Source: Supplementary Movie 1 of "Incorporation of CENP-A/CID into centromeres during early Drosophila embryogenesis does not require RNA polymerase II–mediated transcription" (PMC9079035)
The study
The authors inject early syncytial Drosophila melanogaster embryos with inhibitors of RNA polymerase II transcription, or with the carrier solution only, and film them to test whether loading of the centromere-specific histone CID (the fly CENP-A) onto centromeres depends on transcription.

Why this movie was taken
It is the control for the alpha-amanitin injections. The embryo received only injection buffer, before the end of nuclear cycle 6. It carries maternally provided CID-EGFP (green, marks centromeres) and the histone His2Av-mRFP (white, marks chromatin). Single panel, viewed at the embryo surface lying against the coverslip; filming starts in interphase of nuclear cycle 11. Spinning disc confocal, 100x objective, stacks of 19 planes 0.5 µm apart, one stack every 60 s at 25 °C. The printed clock (min:sec) runs from 0:00 to 94:00. Scale bar 5 µm.

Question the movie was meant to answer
Without inhibitor, how do the nuclei and their centromeric CID-EGFP signals behave over time as the embryo develops?

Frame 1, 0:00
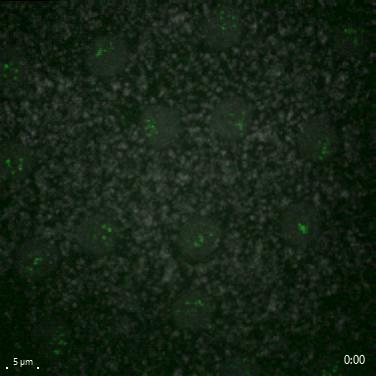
The embryo is still a syncytium: its nuclei share one cytoplasm and divide almost synchronously beneath the surface, alternating S phase and mitosis with little or no gap phase. Maternal proteins and mRNAs largely drive these cycles, before major zygotic transcription begins around cycle 14. His2Av-mRFP reports chromatin, while CID-EGFP marks the nucleosomes that specify centromeres, where kinetochores assemble. Replication shares existing CID between sister centromeres, so each cycle must replenish it; earlier work in these embryos places loading around exit from mitosis. The study asks whether that loading needs transcription, and this buffer-injected embryo shows what happens with transcription uninhibited.

The nuclei are now in interphase of cycle 11, with His2Av spread faintly through round nuclei about 6–7 µm across, so their chromatin is decondensed. CID is concentrated in several small foci, usually gathered toward one side of each nucleus. This fits the Rabl arrangement, in which centromeres keep the poleward position they had in anaphase; the tight central cluster in one nucleus is probably the same arrangement seen nearly end-on. Wide cytoplasmic spaces separate the nuclei, as expected before the remaining divisions. The granular cytoplasmic signal may include maternal His2Av, which is known to be stored on lipid droplets, although yolk autofluorescence could contribute.

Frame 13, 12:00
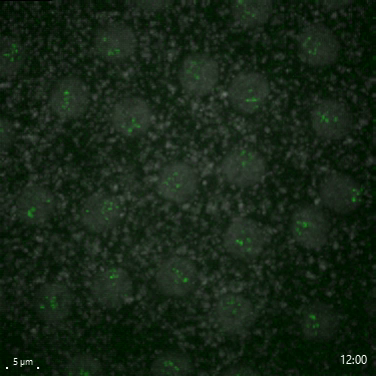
The nuclei have completed mitosis 11 nearly in step and are now in interphase of cycle 12, roughly twice as numerous and more closely spaced because no cytokinesis separates them. His2Av shows chromatin compacting into chromosome masses by 4:00, then sister sets in anaphase at 6:00; by 10:00 the daughters are round and decondensed. Each division takes only minutes, as expected for cycles run on maternal stores.

At 6:00, CID caps the leading edge of each chromatin set, where kinetochores are being pulled poleward. Daughter centromeres then stay clustered on one side, which directly supports the Rabl reading. CID foci look weak in the condensed chromosomes at 4:00 but bright from anaphase until about 10:00. This fits new CID loading during mitotic exit, although tight clustering would also concentrate the signal. By 12:00 the clusters have loosened into dimmer foci as the nuclei swell, probably during S phase, so the dimming need not mean CID loss.

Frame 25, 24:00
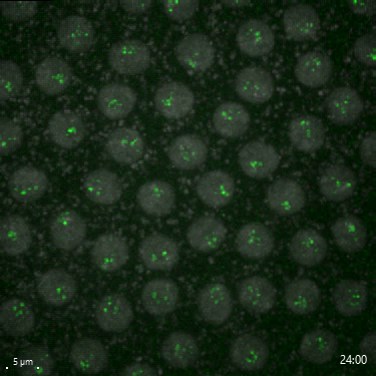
The nuclei have completed mitosis 12 and entered interphase of cycle 13, again roughly doubling in number within the shared cytoplasm. Chromatin becomes patchy at 14:00 and has condensed into chromosomes by 15:00. Anaphase is under way at 17:00, with some upper nuclei already well separated while most others have only begun, so mitosis passes through the field with a slight lag. All sister sets are far apart at 18:00, 12 minutes after the equivalent stage of mitosis 11, with kinetochores leading and arms trailing. Small round daughters form by 19:00 and then swell, probably through nuclear import as chromatin decondenses.

CID repeats its cycle: faint in condensed chromosomes, then bright caps in anaphase. Summed over the field, visible CID rises at least twofold from 16:00 to 18:00 and by about half again by 22:00, so the change is more than centromeres crowding at the pole. Yet the condensed chromosomes show less CID than the interphase before them, so part of the swing must reflect how visible centromeres are rather than replenishment. Six minutes after anaphase, CID foci remain brighter than at 12:00, the matching point of cycle 12. Perhaps cycle 13, known to have a longer S phase, is less advanced. Nuclear His2Av is also stronger while cytoplasmic granules are sparser, suggesting that nuclei are drawing on the maternal histone store.

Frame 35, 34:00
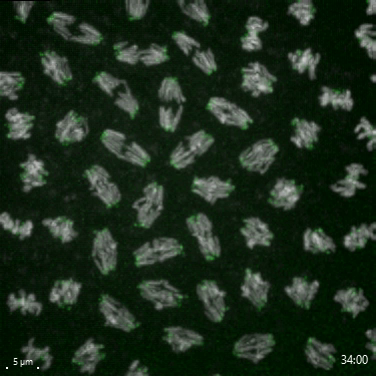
The nuclei have passed through S phase and entered mitosis 13, with anaphase now sweeping through the syncytium as a wave. Nuclei in the upper middle have widely separated sister sets, while many near both side edges still hold compact chromosome plates. Such waves are known to reflect Cdk1 activity spreading through the shared cytoplasm, and the lag across the field looks larger than in mitosis 12. Anaphase comes about 17 minutes after it began at 17:00 in the previous mitosis, against 12 before, supporting the earlier idea of a lengthened S phase, probably as replication slows and the checkpoint kinase Chk1 restrains Cdk1.

Centromere clusters persist to 27:00, then disperse and dim as chromatin becomes patchy by 29:00, so CID weakening here accompanies chromosome condensation. Bright chromatin also mutes CID lying over it in this merged display, so the fall is partly apparent. Caps reappear where kinetochores lead the chromatids, while neighbouring plates show little CID. This ties the gain to anaphase, but cannot separate new loading from centromeres becoming more visible as they leave the plate. Cytoplasmic granules vanish as chromosomes brighten, possibly through display scaling, so their earlier thinning is weak evidence for histone depletion.

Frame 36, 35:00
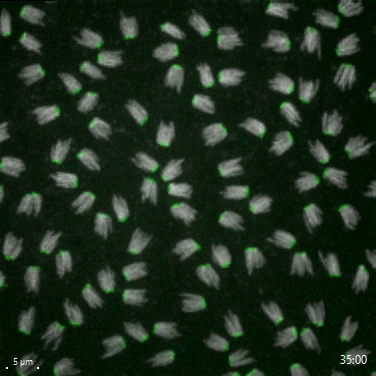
The embryo has carried essentially all its visible nuclei through chromatid separation within this one minute, including those still in plates near the side edges. Loss of sister cohesion, known to require APC/C-driven securin destruction, therefore lagged by only about a minute across the field. In the first nuclei to separate, opposing centromere caps went from roughly 8 to 13 µm apart, probably through kinetochore-microtubule shortening plus spindle elongation. Arms trail as free fingers and no obvious chromatin bridges remain, so segregation looks clean.

CID has changed from scattered, dim foci into a bright, nearly continuous cap on each poleward face. Summed over the field, visible CID rises by roughly a quarter to a half in this minute, after a larger jump the minute before, even allowing for bright chromatin masking it. Convergence alone should concentrate the signal without adding to it, so this fits earlier work placing loading at exit from mitosis in these embryos (PMC3531477). Still, the plates showed less CID than the preceding interphase, so centromeres emerging from dense chromatin or from depth probably contribute. Some right-edge sets still have splayed arms and weaker caps, consistent with their later start.

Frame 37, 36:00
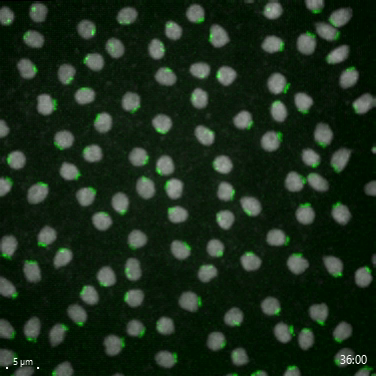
The nuclei have moved from late anaphase into telophase: within a minute, the trailing chromosome arms have drawn in, and each fan about 4–4.5 µm long has become a smooth, compact mass about 3 µm across. Sister sets no longer clearly move apart, so this is chiefly axial shortening and gathering of chromosomes, probably preparing for a single nuclear envelope to enclose each set; the envelope itself is unlabelled. Several nuclei near the right edge remain elongated or tapered, so they are still trailing the wave.

Centromeres stay polarised, but their broad caps have contracted into short bands or clustered foci. Summed over the field, visible CID rises by only about 10–20% in this minute, so the steep increase of anaphase is slowing but has not clearly stopped. Some clusters protrude beyond the His2Av mass, probably because kinetochores are still held poleward as the arms recoil, although a delay between channels could exaggerate this during such rapid motion.

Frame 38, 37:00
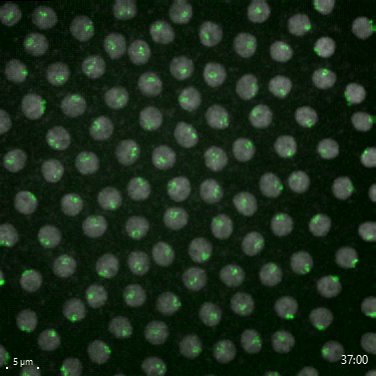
The nuclei are leaving telophase and forming the interphase nuclei of cycle 14: in one minute the compact masses about 3 µm across have become smooth, round nuclei nearly 4 µm wide. That roughly doubles their volume, so His2Av dims probably because chromatin is decondensing and spreading out, not because histone is lost. The rounding suggests that sealed envelopes are importing protein. Nuclei near the right edge remain smaller and brighter, so the mitotic wave now continues as a wave of nuclear re-formation. Sister sets are also more evenly spaced, probably pushed apart by microtubule asters.

Centromeres remain clustered, but the poleward caps have become groups of separate foci, many now lying within the nuclear outline. Chromatin may have expanded around them, or the clusters may be turning toward the embryo surface, where cycle 14 centromeres are known to lie. Protruding caps persist mainly in the lagging nuclei, which ties that protrusion to mitotic exit. CID stays bright without a clear further gain.

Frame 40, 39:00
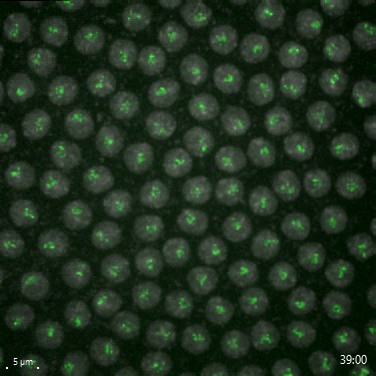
The embryo is building its cycle 14 interphase nuclei, which widen from nearly 4 to about 4.5–4.7 µm. That is close to another doubling of volume, with more of the growth in the first minute. Continued import through re-formed envelopes probably drives it, and His2Av dims further as chromatin spreads. Nuclei at the right edge still carry rim caps at 38:00 but largely match their neighbours by 39:00, so the trailing edge of the mitotic wave has nearly closed.

Centromeres have moved from the nuclear rim toward the middle of most nuclear outlines, remaining grouped. Even expansion would preserve their relative offset, so this favours nuclei turning their centromere pole toward the embryo surface, although uneven expansion could contribute and the view hides depth. The clusters are loosening into more distinct foci, and visible CID summed over the field rises by about 30% while the number of nuclei stays the same. New CID may therefore still be added after telophase; alternatively, loosening and turning toward the surface expose centromeres that overlapped or lay deeper before. This view cannot separate the two.

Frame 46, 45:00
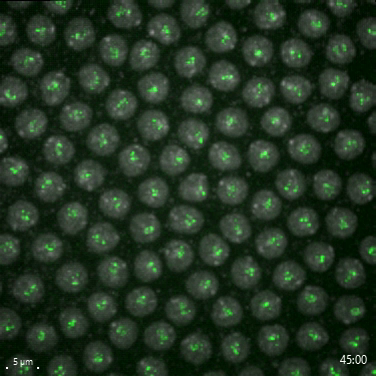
The embryo is settling into the long interphase of cycle 14 rather than heading for another rapid mitosis. About 10–11 minutes after anaphase, cycle 13 nuclei were already turning patchy and losing their centromere clusters; these nuclei keep mostly even, decondensed chromatin and bright, grouped CID. Other work attributes this pause to loss of Cdc25 activity (String and Twine), which keeps Cdk1 inactive while zygotic transcription rises and cellularisation begins. Nuclear growth has slowed sharply, with widths now near 5 µm.

Centromeres stay near the middle of most nuclear outlines, but their lumpy clusters have resolved into a few sharp foci or small rings. Visible CID summed over the field climbs a little until about 41:00 and is then nearly level, while individual spots keep getting brighter. Several centromeres therefore probably share each focus as they gather in the forming chromocentre, and the later sharpening need not mean new CID loading. From about 40:00, small His2Av puncta accumulate, often at nuclear margins and away from CID. These could be compact chromatin or histone-bearing lipid droplets beside the nuclei, since similar specks also appear in the cytoplasm.

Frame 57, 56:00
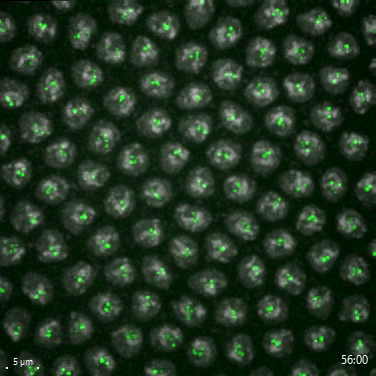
The embryo is holding its nuclei in cycle 14 interphase while their chromatin becomes strongly compartmentalised. Twenty-one minutes after anaphase, already longer than the roughly 17 minutes separating the last two anaphases, no nucleus has divided. His2Av puncta thicken into patches from about 49:00, and by 56:00 bright, irregular masses stand against dimmer chromatin that still fills the nuclear outline. Because they develop inside the nuclei, many of the earlier marginal puncta were probably compact chromatin rather than lipid droplets.

Much of the dense chromatin lies beside or around CID, as expected if pericentromeric repeats are gathering into a chromocentre. In other work, cycle 14 is when HP1-rich heterochromatin matures and satellite DNA replicates late. Patchiness preceded mitosis in cycle 13, but there the centromere clusters dispersed and dimmed; here CID stays in a few bright, compact foci, so mitotic prophase is unlikely. CID shows no clear further gain, while some nuclei become oval or irregular, perhaps as the cytoskeleton reorganises for cellularisation.

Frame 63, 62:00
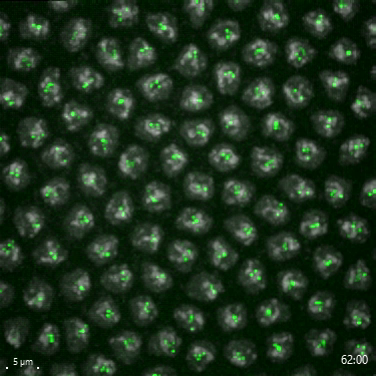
The embryo is still holding its nuclei in cycle 14 interphase, now 27 minutes after anaphase, and changes little in these six minutes. None condenses discrete chromosomes or disperses its centromere cluster, which further weakens the prophase alternative. Dense chromatin persists as thick strands and lobes beside CID, perhaps slightly better separated, so the compartments appear to be maintained and gradually refined.

Centromeres shift within their clusters from minute to minute, and foci merge or split in outline, yet many nuclei keep a recognisable arrangement, such as two separate foci or one short bar. This suggests that centromeres are loosely tethered within the chromocentre; small nuclear rotations could also change how foci overlap. CID shows no sustained gain or loss, consistent with retention of existing nucleosomes, though slow turnover would be invisible.

Nuclei jostle and some look more angular, but they keep their neighbours and widths near 5 µm. Elongation during cellularisation would run mainly along the viewing axis, so this view could miss it.

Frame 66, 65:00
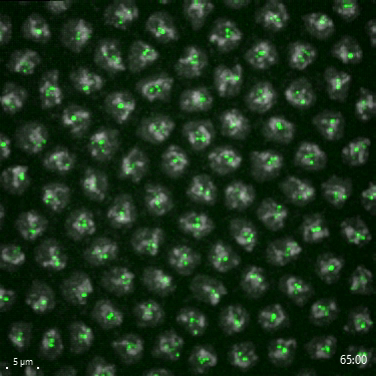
The embryo still holds its nuclei in cycle 14 interphase, 30 minutes after anaphase. None condenses chromosomes, neighbours stay the same, and dense chromatin keeps its place beside CID, so the nuclear compartments look stable over these three minutes.

Centromeres keep moving within that stable layout. In one nucleus a short CID bar draws into a single round focus, while in another nearby a bar opens into several foci. Because they go both ways, this looks like jostling of tethered centromeres, or rotation changing their overlap, rather than steady fusion. CID dims in a few nuclei without a field-wide trend, so it gives no evidence of loss or new loading.

Several nuclei have angular or lobed outlines, and one near the upper middle is notched at 65:00. In other work, microtubules push on the envelope during cellularisation, while Kugelkern promotes its wrinkling; such forces could also stir the chromatin here, but neither is labelled.

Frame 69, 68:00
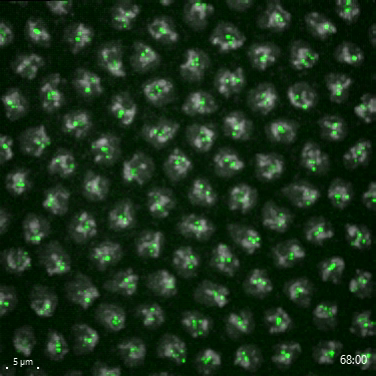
The embryo keeps its nuclei in cycle 14 interphase, now 33 minutes after anaphase: none condenses chromosomes, and CID remains grouped within dense chromatin. The chromocentre arrangement persists while its parts shift. One nucleus keeps the same two separated CID foci throughout, its neighbour's short bar opens into two foci, and a third nucleus's compact cluster becomes dim and diffuse. That single loss of sharpness, without a general decline, could reflect depth or motion rather than CID loss.

In several nuclei, dense chromatin and CID lie to one side and dimmer chromatin fills the other. Two near the middle right now taper on the dim side, slightly more than at 65:00. They may be lengthening inward for cellularisation and appear tilted here, with centromeres at the surface end, although sideways squeezing could give the same shape. The notched nucleus remains lobed, so its deformation lasts for minutes rather than being a brief flicker.

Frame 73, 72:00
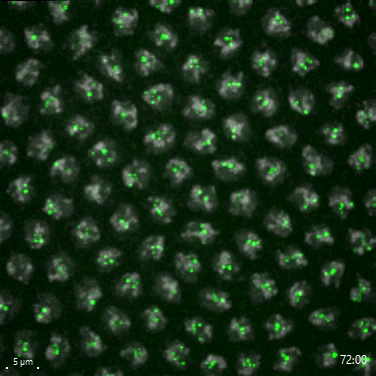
The embryo keeps its nuclei in cycle 14 interphase, now 37 minutes after anaphase: no nucleus condenses chromosomes, and dense chromatin still surrounds most CID clusters. Centromeres go on shifting within that framework. One nucleus holds the same two CID foci throughout, while in another, right of centre, diffuse CID at 68:00 resolves into several foci within a minute. Just above it, a bright CID focus develops a short tail, persists to 71:00, then is faint at 72:00. Because sharpness can return so quickly, these changes probably reflect motion or depth rather than gain or loss of CENP-A nucleosomes, which turn over slowly in other systems. The field as a whole shows no trend in CID.

The two tapered nuclei have become less drawn out, one nearly rounded, so their taper was at least partly transient. That weakens the earlier suggestion of inward elongation seen at a tilt and favours passing cytoskeletal forces or nuclear rotation, though cellularisation itself remains unlabelled here.

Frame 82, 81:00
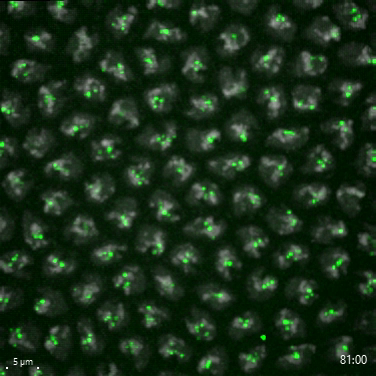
The embryo keeps its nuclei in cycle 14 interphase, now 46 minutes after anaphase, but their shape is changing across the field. Many now look longer: one right of centre stretches steadily from about 5 to nearly 7 µm, and several others exceed 6 µm without narrowing to match. This revises the last note: although individual tapers come and go, lengthening is now a sustained trend. Nuclei are known to elongate inward during cellularisation, so they may be seen at a tilt, though nuclear growth could contribute. Their varied long axes argue against a single tissue-wide stretch.

Dense chromatin and CID more often occupy one side, with dimmer chromatin extending opposite, so the chromocentre stays polarised. That lengthening nucleus shows faint, diffuse CID until 78:00, then a bright bar by 81:00, while one nearer the right edge nearly loses its foci by 80:00. Such opposite changes, without a field-wide trend, favour rotation or depth shifts over CENP-A loading or removal.

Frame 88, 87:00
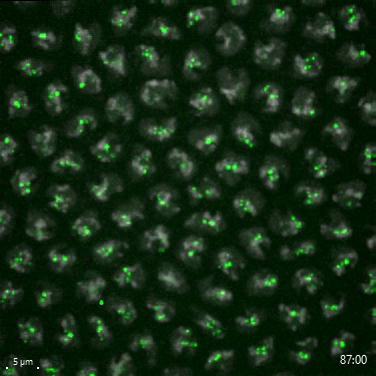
The embryo keeps its nuclei in cycle 14 interphase, now 52 minutes after anaphase, with no chromosomes condensing. Individual centromere clusters appear and vanish without a field-wide trend. Right of centre, the elongated nucleus loses its bright CID bar within one minute and stays faint. Above it, two nuclei dim, then regain one or two sharp foci by 87:00. CENP-A turnover could hardly do this so quickly and reversibly. Some nuclei that lose CID, including one upper middle that broadens, also lose sharp dense chromatin and look rounder or ring-like. That favours the whole chromocentre end moving out of the imaged depth.

Individual nuclei do not simply keep lengthening: that nucleus and its left neighbour shrink from nearly 7 to about 5.5 µm, although the field as a whole stays more elongated than at 72:00. Their outlines probably vary with tilt, depth and cytoskeletal forces. In the last minute nuclei at the left side shift inward by roughly 1 µm while those at the right shift about 0.5 µm the opposite way, all keeping their neighbours. Simple embryo drift would carry both sides together, so tissue movement is probably beginning.

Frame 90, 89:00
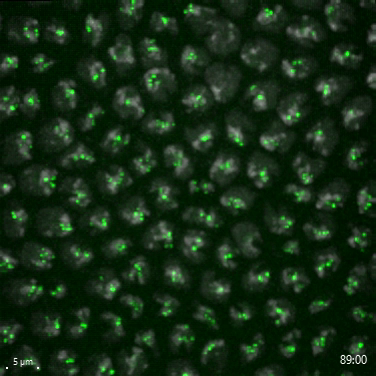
The embryo is speeding up a tissue-scale movement, probably early gastrulation, while its nuclei remain in cycle 14, now 54 minutes after anaphase. Nuclei on both sides travel about 3 µm toward a nearly stationary middle, faster from 88:00 to 89:00, and new ones enter at both edges. Gastrulation movements are known to need zygotic transcription, which is uninhibited here; without a membrane label, apical constriction remains a guess.

Many left-side nuclei broaden to 6 µm or more, with dim chromatin pointing outward and the chromocentre toward the middle; several at upper right show the reverse. Such shared polarity suggests nuclei are tilting with their cells. Three in the upper middle become large, pale and almost CID-free, while one right of centre shrinks to a small CID-bearing patch, as expected if different levels of elongated nuclei now lie in view. Most other nuclei keep bright CID, so centromeres seem to be carried along rather than losing CENP-A.

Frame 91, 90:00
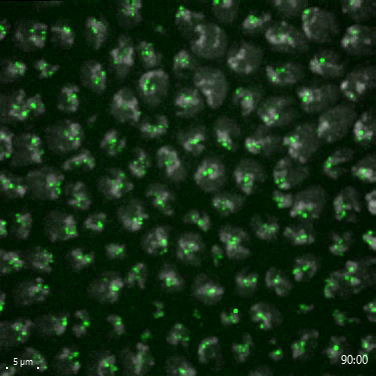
The embryo is speeding up its tissue movement, still in cycle 14 about 55 minutes after anaphase with no chromosomes condensing. Nuclei on the right travel about 3 µm or more toward the interior in this minute, those on the left only about 1–1.5 µm. The nearly stationary zone therefore lies left of the middle, and convergence is lopsided.

Several nuclei in the lower and central field shrink to small CID-bearing patches or disappear. If centromeres mark the outer end, these nuclei are probably sinking, leaving that tip in view last; in other work nuclei move inward as cells change shape at gastrulation. Surface curving away could do the same, and membranes are unlabelled. On the right, meanwhile, more nuclei look broad, with dim chromatin trailing outward and chromocentres leading, so tilt is spreading there.

One pale nucleus right of centre regains bright CID while one farther right nearly loses it, again favouring depth or tilt over CENP-A turnover.

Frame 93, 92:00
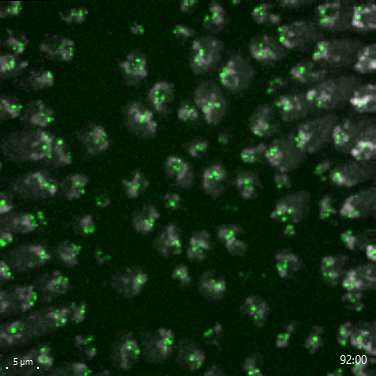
The embryo is deepening its tissue movement, and nuclei are leaving the imaged depth inward. Neighbours from both sides converge, yet the middle grows sparser: several nuclei there shrink to CID-bearing tips or vanish, leaving wide gaps. Sideways spreading cannot explain that. The three pale, CID-poor nuclei in the upper middle regain bright CID by 92:00, as expected if sinking nuclei bring their outer, centromere end into view before disappearing. That strongly supports positional change over CENP-A loss.

Nuclei on both flanks now form opposing fans, some stretching to about 9 µm, with chromocentres leading toward the middle and dim chromatin trailing outward. The cells are probably leaning into a forming fold; ventral furrowing is a candidate, where apical constriction is known to drive nuclei inward, but neither membranes nor embryo orientation is visible. Right-side convergence slows in the second minute while many left-side nuclei speed up, so the stationary zone has shifted rightward since the last note. No chromosomes condense, so nuclei remain in interphase.

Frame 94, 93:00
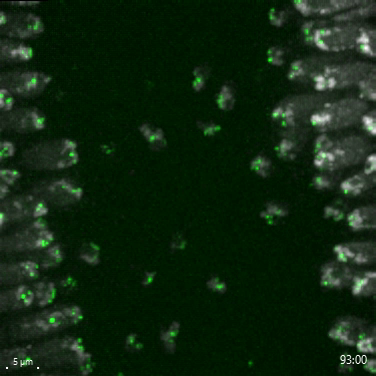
The embryo is internalising the middle of the field: in one minute most central nuclei leave the imaged depth, opening a gap roughly 32–43 µm wide that runs the full height of the view. About a dozen remain there, nearly all reduced to small patches still carrying CID, so their centromere ends are again the last parts visible. Loss of focus alone would not spare the flanks, and the speed makes static surface curvature unlikely. In ventral furrow formation, about ten minutes of apical constriction is known to give way to rapid inward movement (PMC8896829); this fits that fast phase, though membranes and embryo orientation remain unseen.

Flanking nuclei keep advancing, by roughly 3 µm on the left and probably a similar distance on the right, where they are harder to follow, and now lie almost sideways in parallel ranks. Many reach about 10 µm, chromocentres facing the gap, as expected if their cells are tilting or being stretched toward a fold. Chromatin remains decondensed outside the chromocentres, so this is still interphase. Some right-flank chromocentres show little CID, but unchanged brightness in neighbours favours depth or tilt over loss.

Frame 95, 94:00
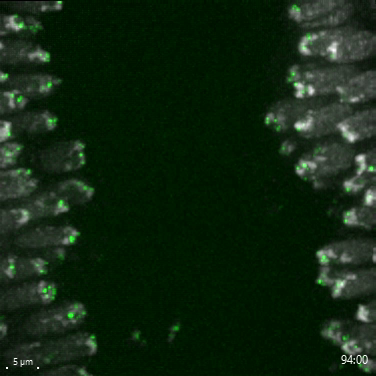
The embryo has nearly finished carrying the central nuclei out of the imaged depth: of about a dozen remnants, only two small CID-bearing tips remain clear in the gap, plus a shrinking one beside the right flank. Centromere ends are again the last to vanish, as expected for cells sinking into a fold, probably the ventral furrow.

Flanking nuclei still converge, mostly by 1–3 µm, with the left flank slower than a minute earlier. On the right, several nuclei behind the front advance nearly 3 µm while leaders move about 1 µm or less, so ranks close up. The gap therefore narrows only slightly, probably because cells at its rim turn downward as others arrive.

Elongated nuclei keep decondensed chromatin and polarised chromocentres with clustered CID, 59 minutes after anaphase. Without inhibitor, centromeres thus kept visible CID through three divisions and into probable gastrulation, though this control alone cannot show whether loading needs transcription.

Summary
The early embryo multiplies nuclei in a shared cytoplasm, largely on maternal supplies, and each division must pass marked centromeres to both daughters. Starting in cycle 11 interphase, the nuclei divided three times, with anaphases at 6:00, 17:00–18:00 and 34:00–35:00. The last swept across the field as a clear wave, after a milder lag in mitosis 12, and the interval before it (about 17 minutes against 12) fits a lengthening S phase. Each time, CID was faint in condensed chromosomes, formed bright poleward caps in anaphase, then stayed clustered in the daughters.

From 37:00 the nuclei entered cycle 14 and did not divide again, as expected when Cdk1 is restrained and zygotic transcription rises. Dense chromatin gathered beside CID from about 49:00, probably as the chromocentre matured, and this polarised arrangement persisted. From about 87:00 nuclei on both flanks converged while central nuclei later left the imaged depth, centromere end last, opening a gap more than 30 µm wide by 93:00. Ventral furrow formation is likely, but neither membranes nor embryo orientation was visible.

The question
The movie clearly answers the descriptive question for this one embryo. Nuclei complete mitoses 11–13 without obvious chromatin bridges, pause in cycle 14 and begin probable gastrulation. CID recurs as anaphase caps (6:00, 18:00, 35:00), remains clustered through telophase (36:00) and cycle 14 (62:00, 87:00), and is still present at 94:00.

It answers only partly when CID loads. Summed over the field, visible CID rises more than threefold from 33:00 to 35:00, climbs further to about 41:00, then stays nearly level; the study's DMSO control movie shows the same course. Crowding alone should not raise a sum, so loading from anaphase into early interphase fits. But metaphase shows less CID than the interphase before it, so depth, overlap and masking by bright chromatin also change what is visible. The movie cannot show whether loading needs transcription; that requires the inhibitor movies. Later morphogenesis suggests that injection left zygotic transcription working. Cycles 6–10 were not filmed.

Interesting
1. At 36:00 some CID clusters protrude beyond the compact His2Av mass. Kinetochores may still be held poleward while arms recoil. I am moderately unsure, because channel delay could exaggerate it. Simultaneous two-colour imaging with labelled microtubules, plus acute microtubule depolymerisation, would test this.

2. Between 81:00 and 87:00 CID clusters fade and return within minutes. Rotation or depth change is likelier than CENP-A turnover; I am fairly confident. Deeper, faster stacks with summed CID per nucleus should show constant totals, and photobleaching would measure exchange.

3. At 92:00–94:00 chromocentres face the gap, and centromere ends disappear last. Centromeres probably stay at the apical end as nuclei elongate and sink, perhaps through envelope tethers. I am fairly confident of the polarity, less so of tethering. Membrane and envelope markers would confirm position; disrupting candidate tethers or microtubules would test the cause.

